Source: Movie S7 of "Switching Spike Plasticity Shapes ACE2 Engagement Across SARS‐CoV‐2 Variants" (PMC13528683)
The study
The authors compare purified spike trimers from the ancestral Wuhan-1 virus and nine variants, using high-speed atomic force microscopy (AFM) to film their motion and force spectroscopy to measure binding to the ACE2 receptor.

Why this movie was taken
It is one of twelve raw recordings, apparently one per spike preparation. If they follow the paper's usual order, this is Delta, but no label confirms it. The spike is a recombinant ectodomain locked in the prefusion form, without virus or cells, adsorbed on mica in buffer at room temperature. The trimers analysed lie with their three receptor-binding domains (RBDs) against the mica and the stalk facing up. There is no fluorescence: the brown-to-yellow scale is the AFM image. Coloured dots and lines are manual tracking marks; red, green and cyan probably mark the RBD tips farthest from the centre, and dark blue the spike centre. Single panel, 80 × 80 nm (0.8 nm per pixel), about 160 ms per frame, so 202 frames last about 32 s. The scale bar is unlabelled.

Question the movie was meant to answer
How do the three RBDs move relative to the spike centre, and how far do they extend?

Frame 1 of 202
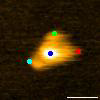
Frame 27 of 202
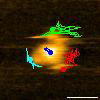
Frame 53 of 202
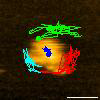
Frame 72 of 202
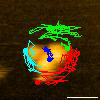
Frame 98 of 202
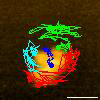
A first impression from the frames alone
The trimer turns in one net direction over most of the recording, beyond the 8–14 s co-rotation. Seen: the third arm's mark goes from about 200° around the core in frame 1 to about 155° in frame 64, 145° in frame 98, 130° in frame 127 and 120° by about frame 161, with no lasting return. The most mobile arm's net change from frame 1 to 161 is similar, about 75° the same way, but with large back-and-forth swings. The originally longest arm also moves the same way until its track is buried. These angles are rough readings from sampled frames. Lagging behind a moving core would pull arms toward one common bearing, yet one arm turns toward the trailing side and another away from it, so rotation fits better. Inference: the spike pivots on mica. A one-way bias has no thermal cause in a passive protein over long times, so it is either chance in a slow random walk or a torque from the raster-scanning probe. If such rotation is common, reported RBD angular displacements mix body rotation with hinge motion.

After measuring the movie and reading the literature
Spike arms drift around, but not beyond chance
In this film the tracking marks on one spike's three arms turn clockwise on average, unequally and mostly in the middle of the film. A random walk could produce as much, and one of five other molecules turned the opposite way while none clearly turned the same way.

The question was whether this spike trimer, lying with its binding domains on mica, turns as a body in one direction. Three tests that would settle cause could not be run: reversing the scan, using tracks without overlay, and filming a second Delta molecule. The test for rigid turning came out against it: frame-to-frame steps of different arms are uncorrelated, and early in the film the longest arm moves opposite to the others.

What is seen is narrower. In 2 of 3 arms of this one molecule the bearing changes by about 100 degrees clockwise by frames 106-121. The third sits at its starting bearing around frames 86-105 and is clockwise only in seven late readable dots. The mean barely changes in the first 50 frames, turns 60-87 degrees during frames 51-91, depending on smoothing, then flattens with some return. It is an episode, not a steady rotation.

The episode overlaps with the core sliding across the surface, about 15 nm in all; a neighbouring particle moves far less. For the third arm over half of the angle change is the core passing a lagging tip, while for the most mobile arm it is tip travel. The first reader was right that lag alone fails.

The direction is likely but not secure. In frames 53-60 the trimer is compact and re-emerges offset by about half its 120-degree spacing, so passing each label to the next lobe gives an opposite turn (+67 instead of -53). A lobe-path test favours the drawn labels in 21 of 24 settings, by small margins. Averaged images lean the other way.

With the labels accepted, the net turn is about 1.3 standard deviations of a sign-randomised null (p = 0.18-0.25). Of five other movies, none turns clockwise in all arms; one (S10) turns anticlockwise, also within chance; the others show no lasting common turn that I can establish. That removes support for a bias, though six recordings are unopened. A probe torque is not excluded.

The warning about published angular displacements fails for frame steps: the drift is 0.8 degrees per frame against steps of 17.5, and subtracting it changes nothing.

The source paper normalises for translation; the passages read do not treat body rotation, and its Figure 2A could not be displayed. The group's earlier paper already names possible rotations of the spike core. This is an ordinary instance, with cause untested.

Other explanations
1. Arm labels permuted by the manual tracker when the trimer is compact, frames 53-60 (about 15-20%). Against: the drawn labels need a mean move of -53 deg, the next-slot labelling +67 (from a check medians). A lobe-path test on the overlay-removed image favours the drawn labels in 21 of 24 settings; its simple synthetic control gave the right sign 10 of 10. For: the margins are small, the shifted labelling wins in 3 of 24 settings, the red start lobe alone fits the shifted path better in most settings, and averaged images correlate better at +60 (0.28) than -60 (0.06). The sign is probable, not proven.

2. Torque or drag from the raster-scanning probe (about 10%). For: tip effects, possibly lateral forces, disturb bound proteins. Against: opposite sign in S10, no lasting turn in S1; setpoint 85-90%, amplitude about 3 nm; the group's earlier paper reports no noticeable dragging. Scan direction per movie was not found, so not excluded.

3. Pure lag behind a moving core. It explains over half of cyan but not red, so rejected as sole cause.

4. Frame drift: neighbour moves about 2.4 nm over frames 31-73, so not the main cause.

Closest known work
Nearest: PMC9789309 (opened by passages), the same group's earlier HS-AFM study of spike on mica. It shows polar RBD trajectories, 19-24 deg per 154 ms, three arms covering roughly 120-deg shares with occasional overlap, and names "possible rotations of the Spike core" as one cause of imperfect three-fold symmetry; it reports no noticeable tip dragging. Same: system, tracking and the idea of core rotation. Left as new: a signed time course in one molecule, its coincidence with core sliding, and the finding that it does not exceed chance.

PMC7496922 (opened by passages): HS-AFM tip effects on streptavidin-biotin, possibly by lateral forces; dissociation, not rotation.

PMC13528683 (opened by passages): source paper. PMC13088367 (annexin V rotational flexibility): found in a check, not opened.

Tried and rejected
- First two dot trackers were captured by saturated trace clumps; replaced with spatial limits chosen by eye and high-score dots only. Positions after about frame 165 were discarded.
- Cumulative image registration rejected: a synthetic -120 deg control returned -54, and movie results ranged from -105 to -210 with the settings, all clockwise.
- Contamination of frame-step angular statistics rejected for this movie: removing a -0.8 deg/frame drift leaves the mean absolute step at 17.5 deg (17.51 before); removing the common mode in 9 frames does not reduce it (19.8 to 20.8). Cumulative traces could still be affected.
- The supplement was opened in the first batch, before the pixel work, contrary to the requested order.

